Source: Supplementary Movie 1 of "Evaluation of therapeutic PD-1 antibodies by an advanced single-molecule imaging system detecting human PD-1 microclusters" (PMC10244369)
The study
The authors build an imaging system for the human inhibitory receptor PD-1 (hPD-1) in T cells that meet either antigen-presenting cells or a glass-supported lipid bilayer standing in for such a cell, and use it to compare clinical antibodies against PD-1 and its ligands.

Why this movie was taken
It is part of the basic description of the system. Mouse CD4+ T cells with the AND T cell receptor, lacking mouse PD-1 (Pdcd1-/-), carry hPD-1 tagged with EGFP (shown in grey; brightness reports hPD-1 near the glass). They are plated on a bilayer with the MHC molecule I-Ek loaded with MCC88-103 peptide, and the adhesion molecule ICAM-1. Left: no hPD-L1 (the ligand of hPD-1). Right: hPD-L1 added to the bilayer. TIRF microscopy, one image every 2.5 s; printed clock 0 to 87 s. Scale bars 5 µm; they differ in length, so the panels are at different magnifications.

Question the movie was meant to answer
How is hPD-1 distributed over time where the T cell touches the bilayer, and does this depend on hPD-L1?

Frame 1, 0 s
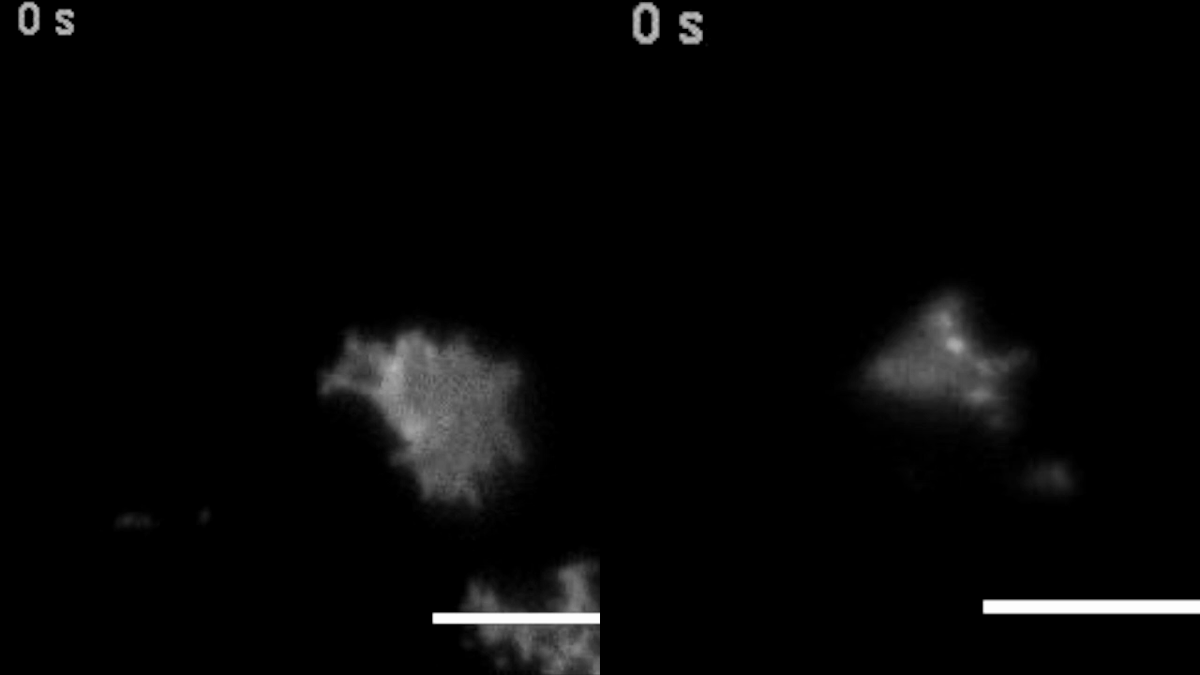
The T cell is pressing its membrane onto an artificial antigen-presenting surface. Its AND TCR can bind MCC88-103 on I-Ek, while its integrin LFA-1 grips ICAM-1, and actin polymerization normally spreads the contact. In other work, engaged TCRs gather within seconds into signalling microclusters that actin flow carries inward. PD-1 bound to its ligand joins these clusters, where its phosphorylated tail recruits the phosphatase SHP2 and dampens TCR and CD28 signalling. Because mouse PD-1 is absent and only hPD-1-EGFP is visible, the comparison asks whether hPD-1 needs hPD-L1 to cluster, or whether antigen contact is enough.

Without hPD-L1, the cell already has a broad, ragged-edged footprint, and hPD-1 lies fairly evenly across it. The modest brightening along one side, next to a protrusion, is probably folded or more closely apposed membrane rather than receptor clustering.

With hPD-L1, the cell touches the bilayer over a smaller area, probably early in spreading. Much of its hPD-1 is still diffuse, but a few brighter spots lie along one margin. These could be the first ligand-bound clusters, though tight membrane contact would also look bright in TIRF. A small separate patch nearby may be another foothold of this cell or a neighbour.

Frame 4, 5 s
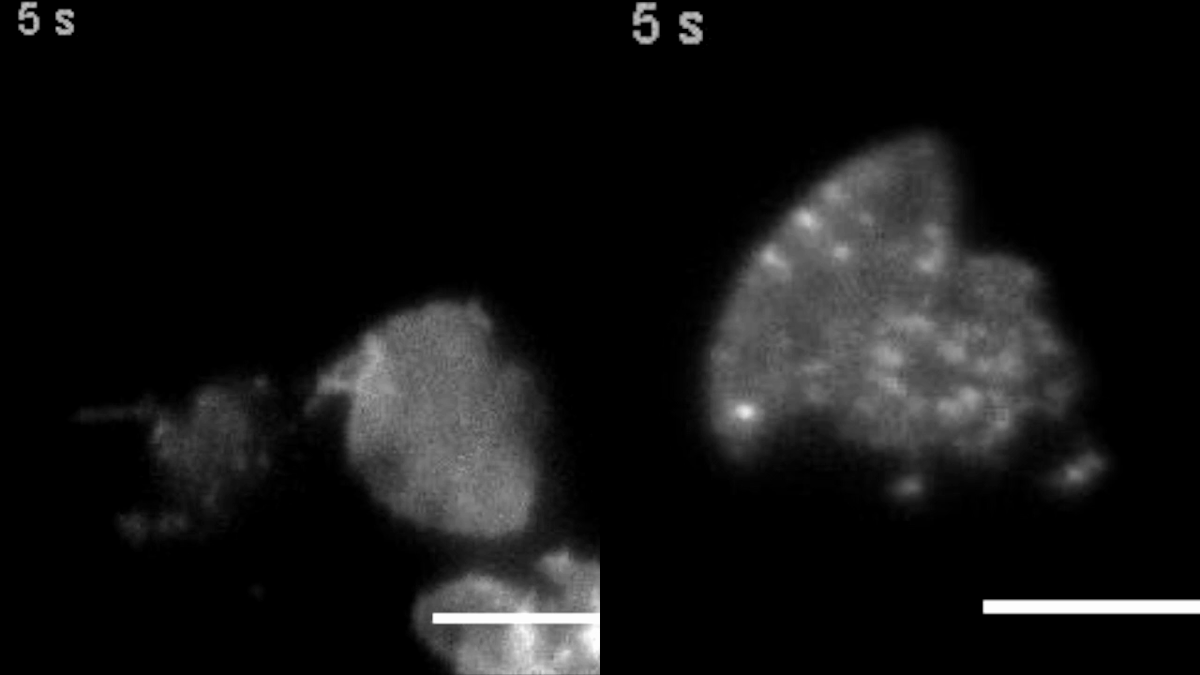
With hPD-L1, the T cell is spreading fast and gathering hPD-1 into microclusters as new membrane meets ligand. Its contact grows about sevenfold in 5 s behind a smooth, curved front, probably driven by branched actin polymerization together with unfolding of spare membrane. By 2 s, hPD-1 puncta already lie along this front; by 5 s there are bright ones at or just behind the edge and many more across the older, more irregular part of the contact. Diffuse receptor persists between them, so clustering is still partial. Whether TCR shares these clusters cannot be seen here.

Without hPD-L1, the cell also spreads, more modestly, and its ragged margin smooths as the gaps between protrusions fill in. Yet hPD-1 remains nearly uniform apart from the brighter protrusion side. Spreading on antigen and ICAM-1 therefore does not by itself cluster hPD-1, which strengthens the ligand-bound reading of the early spots. A dim patch with a thin process has just touched down beside the protrusion; it may be another foothold of this cell or a neighbour landing.

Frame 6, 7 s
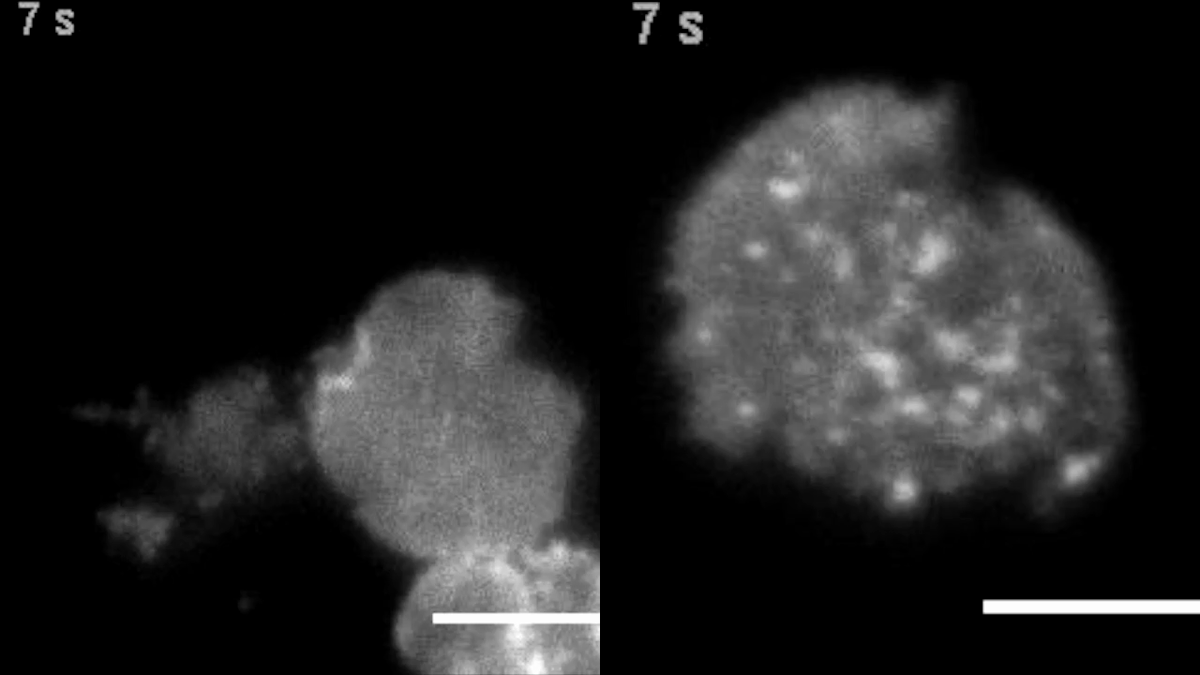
With hPD-L1, the T cell keeps extending its contact while its hPD-1 clusters stay behind and multiply. The leading membrane advances on several sides, and a second smooth lobe fills much of the notch, so the footprint becomes rounder. Clusters that sat at the edge at 5 s now lie inside a rim of mostly diffuse hPD-1, and most of them have faded, while many new puncta appear and only a minority of the older interior ones brighten. Early clusters therefore seem to be labile, perhaps because weakly bound receptor escapes or because the membrane lifts slightly behind the front. Several interior ones hold nearly the same place, so the edge is mainly outrunning them; inward transport is not yet evident. The rim is probably membrane too new to have gathered many receptors. The contact now reaches both outlying patches, favouring footholds of this same cell.

Without hPD-L1, the main cell spreads in rounded lobes, yet its hPD-1 stays even except for a bright ridge along the protrusion side, probably folded membrane. The crowded neighbour's brighter patches may likewise be membrane topography or overlap.

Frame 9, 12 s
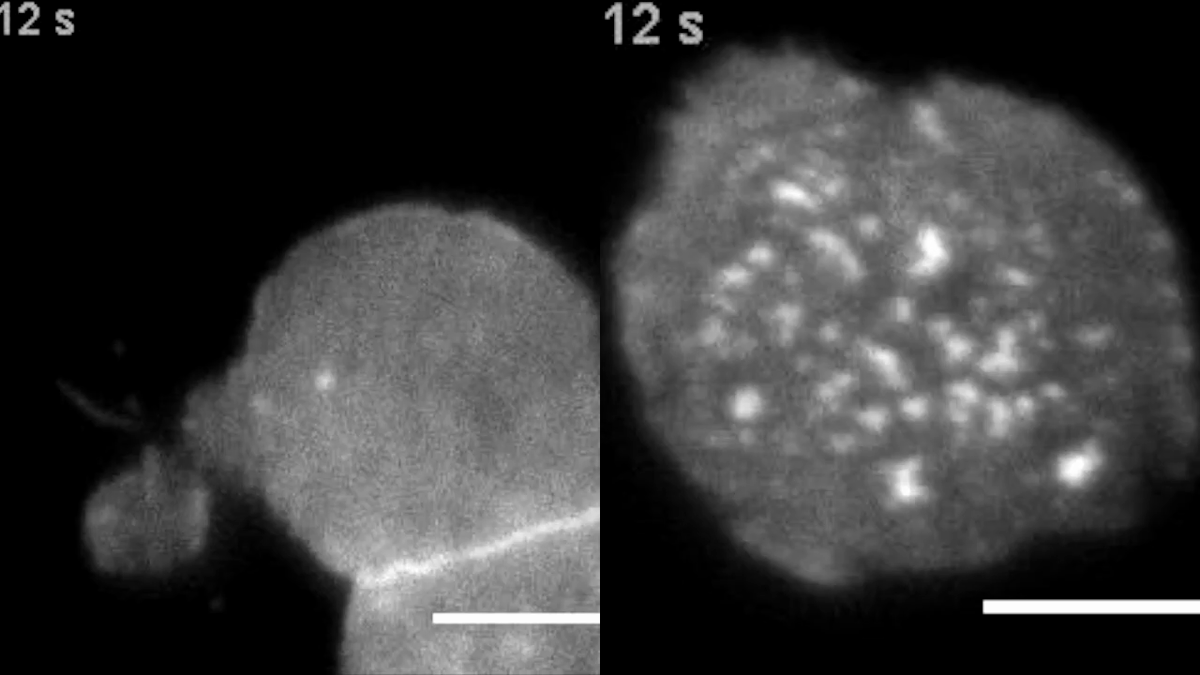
With hPD-L1, the T cell is turning its hPD-1 into bright, discrete microclusters while its membrane keeps advancing. Many clusters gain contrast over the diffuse receptor between them, as expected if ligand keeps trapping mobile hPD-1. Several recognizable ones, including both former outlying footholds, have barely moved since 7 s, so the edge is still outrunning them and central transport has not visibly begun. The widening, mostly diffuse rim fits newly attached membrane, although small puncta already dot one edge and a brighter cluster has appeared near the closing notch. A fresh foothold touched down ahead of the margin at 10 s and was incorporated by 12 s.

Without hPD-L1, the main cell spreads into a smooth disc with even hPD-1. It becomes continuous with the dim patch beside its protrusion, which was therefore most likely its own foothold. Its bright ridge shrinks and disappears, leaving one small spot of uncertain origin, and the crowded neighbour's patches also even out, supporting folded membrane over clustering. The bright seam between these cells is probably abutting or overlapping membranes.

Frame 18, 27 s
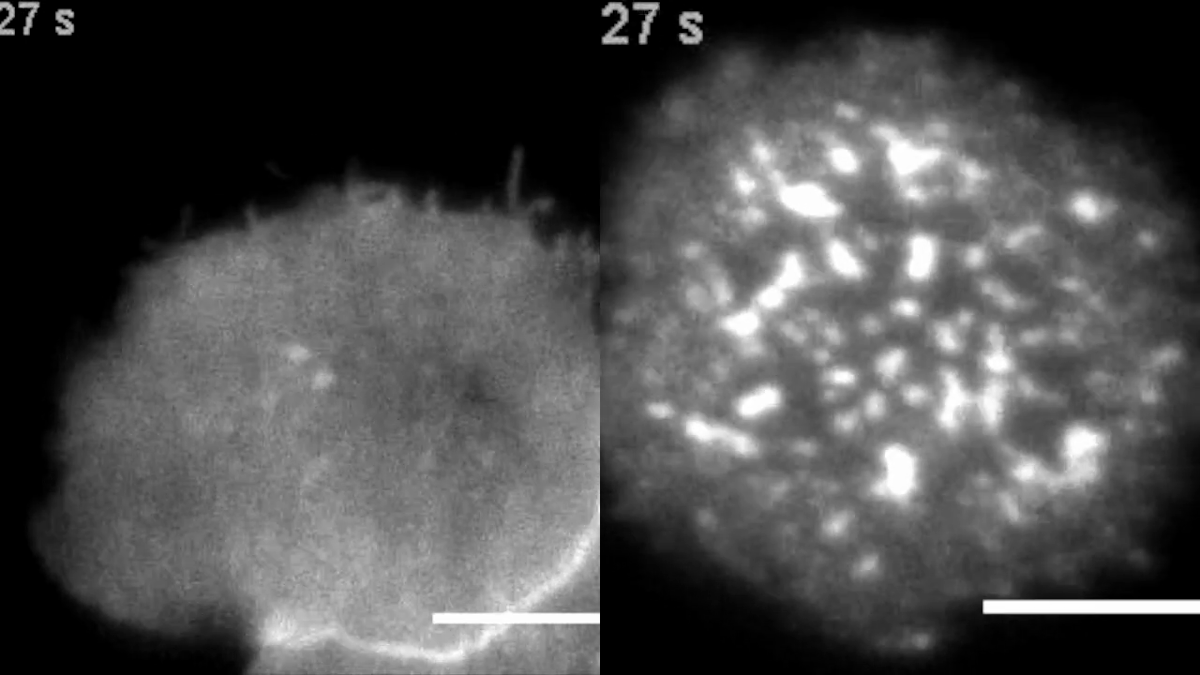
With hPD-L1, the T cell is consolidating its hPD-1 into larger, brighter microclusters while new ones form in the once diffuse rim. Puncta dot the margin from about 17 s, supporting the idea that the rim had simply had little time to capture receptor. Some neighbouring clusters merge or elongate. Spreading ends at about 20–25 s, and most outer clusters by now drift inward at roughly 20 nm/s, probably the first actin-driven transport, while central ones move less and no single central accumulation has formed.

Without hPD-L1, the main cell merges with the small outlying patch between 12 and 15 s, so the patch was most likely its own foothold, not a separate cell. This side keeps spreading and the seam shifts into the neighbour's territory. The opposite margin advances until about 17–20 s, then pulls back, leaving thin processes, probably retraction fibres. Through both extension and retraction, hPD-1 stays nearly even; two small, faint spots remain unexplained.

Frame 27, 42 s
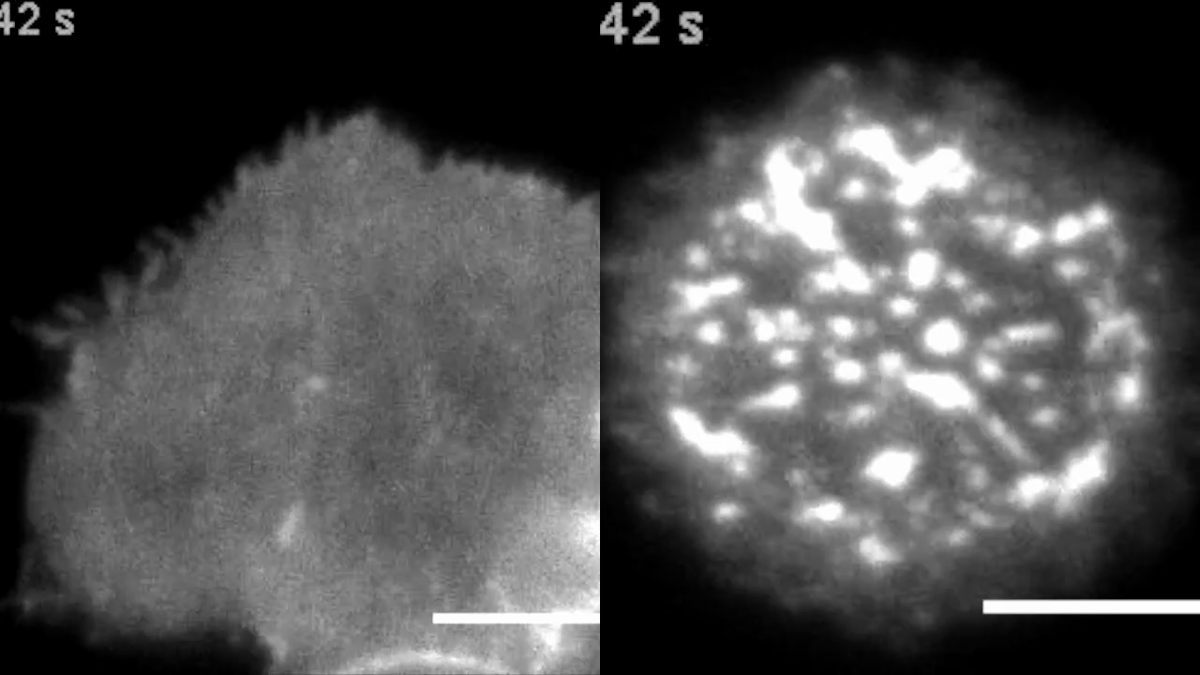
With hPD-L1, the T cell has stopped expanding and is compacting its hPD-1 into fewer, larger microclusters. Neighbouring clusters near two parts of the margin fuse into irregular aggregates, while a round cluster and an elongated one grow near the centre. From about 35 s, several clusters stretch into streaks pointing toward the middle, and many outer puncta have drawn inward, leaving a dim outer rim as the contact edge retreats slightly. This strengthens the case for centripetal transport, probably on retrograde actin flow, although large clusters move little and none dominates the centre. Ligand capture and fusion therefore still seem to outweigh transport.

Without hPD-L1, the cell remodels its edge just as actively: one side advances past its thin processes, while another spreads until about 37 s, then retracts, leaving many fibres. Its hPD-1 nevertheless stays nearly even. The two earlier spots fade, and one short streak appears elsewhere without multiplying, so ligand-independent clustering remains unconvincing. The brighter zone at the neighbour's border is probably overlapping membrane.

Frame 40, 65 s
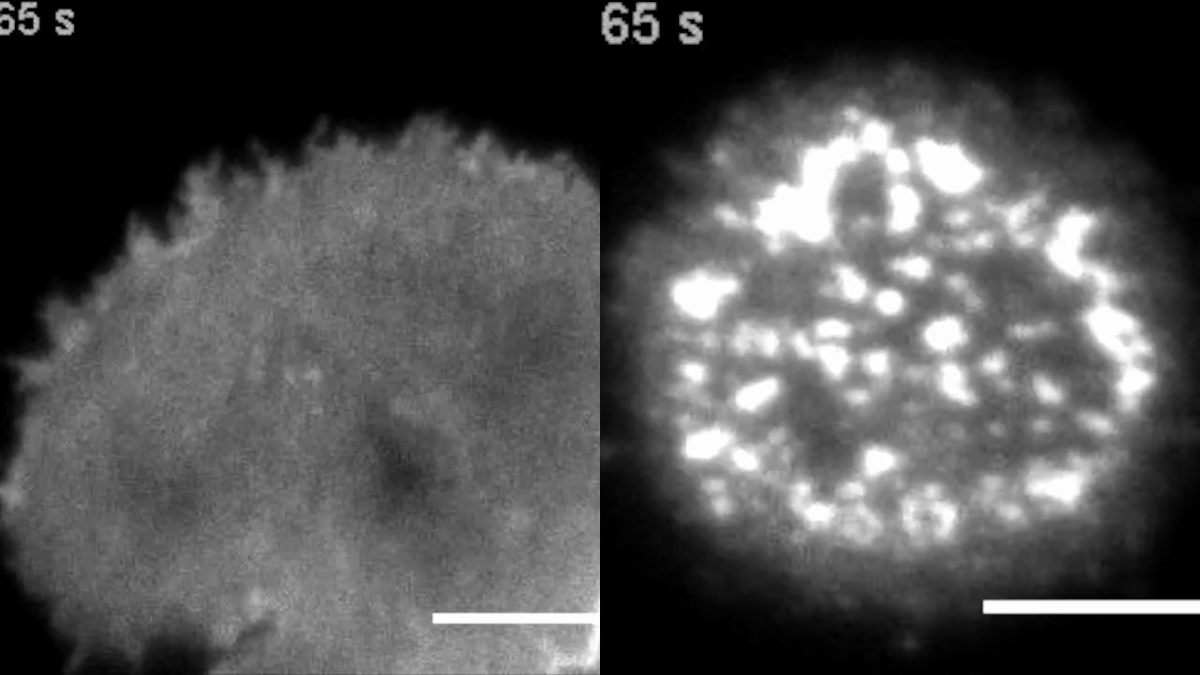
With hPD-L1, the T cell is remodelling its hPD-1 microclusters within a contact of nearly constant size, rather than gathering them centrally. Near the margin, neighbouring clusters fuse into compact aggregates, and by 57–60 s several form an arc along one side. The long radial streak parts by about 50 s, its outer end joining a marginal aggregate and its inner remnant shrinking, so membrane tension or cytoskeletal pulling can also stretch and split clusters. Outer clusters still creep inward on average, but at less than half the pace of the previous interval, as if retrograde flow were slowing or losing its grip on them. A large inner cluster loses its compact shape from 57 s and shrinks, while the round central one stays put. Fusion therefore coexists with breakup or loss, perhaps through ligand unbinding or local membrane lifting. One marginal aggregate reshapes around a dark gap, possibly where membrane has lifted.

Without hPD-L1, protrusions again fill spaces between fibres, yet hPD-1 stays largely diffuse. The short streak fades, and a few faint central spots do not grow. A dark patch fluctuates, then deepens, probably from membrane lifting. The bright neighbour border largely fades, consistent with changing overlap.

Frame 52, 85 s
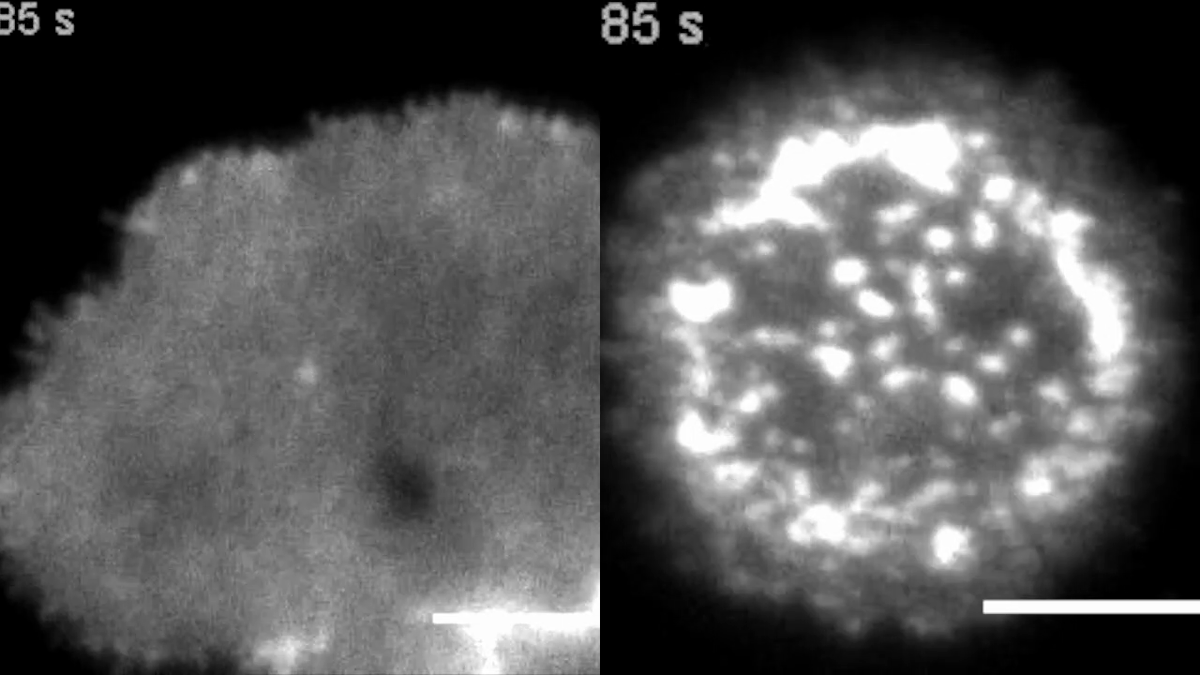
With hPD-L1, the T cell is joining its hPD-1 microclusters into long marginal assemblies while breaking up or losing some inner ones. Two marginal aggregates bridge into an arch, opening the enclosed dark gap toward the interior, and several clusters along one side fuse into a nearly continuous arc. A large, stable central cluster stretches and dims after about 75 s, leaving a thin chain, so even established clusters can be dismantled. Opposite the arch, ring-like clusters disperse into irregular patches before some compact again. Inward drift has practically stopped, and the middle is now dimmer than the ring of assemblies around it. Cytoskeletal reorganization probably drives this, but changing membrane apposition could contribute. A dim, finely ragged rim extends slightly beyond the assemblies, and by 85 s no dominant central accumulation has formed.

Without hPD-L1, the main cell fills gaps along its margin, then pushes out a broad lobe around 75–77 s. Its hPD-1 stays nearly uniform; one faint spot persists without growing, and the dark patch rounds up, probably a lifted area. The neighbour border brightens again, probably overlap. Vigorous edge remodelling therefore still does not reproduce ligand-dependent clustering.

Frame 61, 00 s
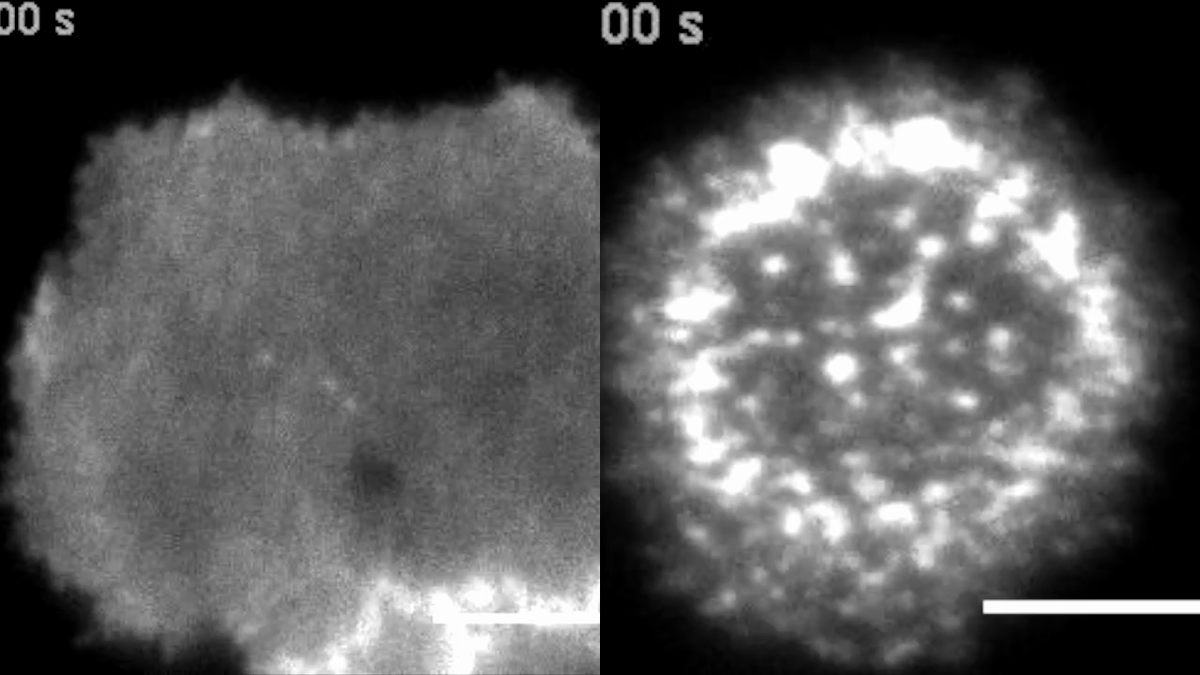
With hPD-L1, the T cell is again breaking up the long marginal assemblies of hPD-1 that it had just built, so that fusion was reversible. The arc along one side shortens until 95 s and is a broad, granular band by 100 s (the clock's leading digit is cut off), while the arch separates into patches. The opposite margin forms thin chains around 92–95 s, then separate puncta. More fine puncta occupy the outer rim as part of the edge advances, suggesting new capture there, although altered membrane apposition could contribute. Inside, neighbouring clusters join by 95 s and compact into a wedge. Fusion and dispersal thus run side by side, probably under cytoskeletal forces, still without a dominant central accumulation.

Without hPD-L1, the main cell fills its concave margin with a broad lobe, while an adjacent edge pulls in slightly. Its hPD-1 stays nearly uniform; the few faint central spots do not grow into clusters. A curved bright fold, then a ragged bright zone, appears at the neighbour's border, probably shifting overlap.

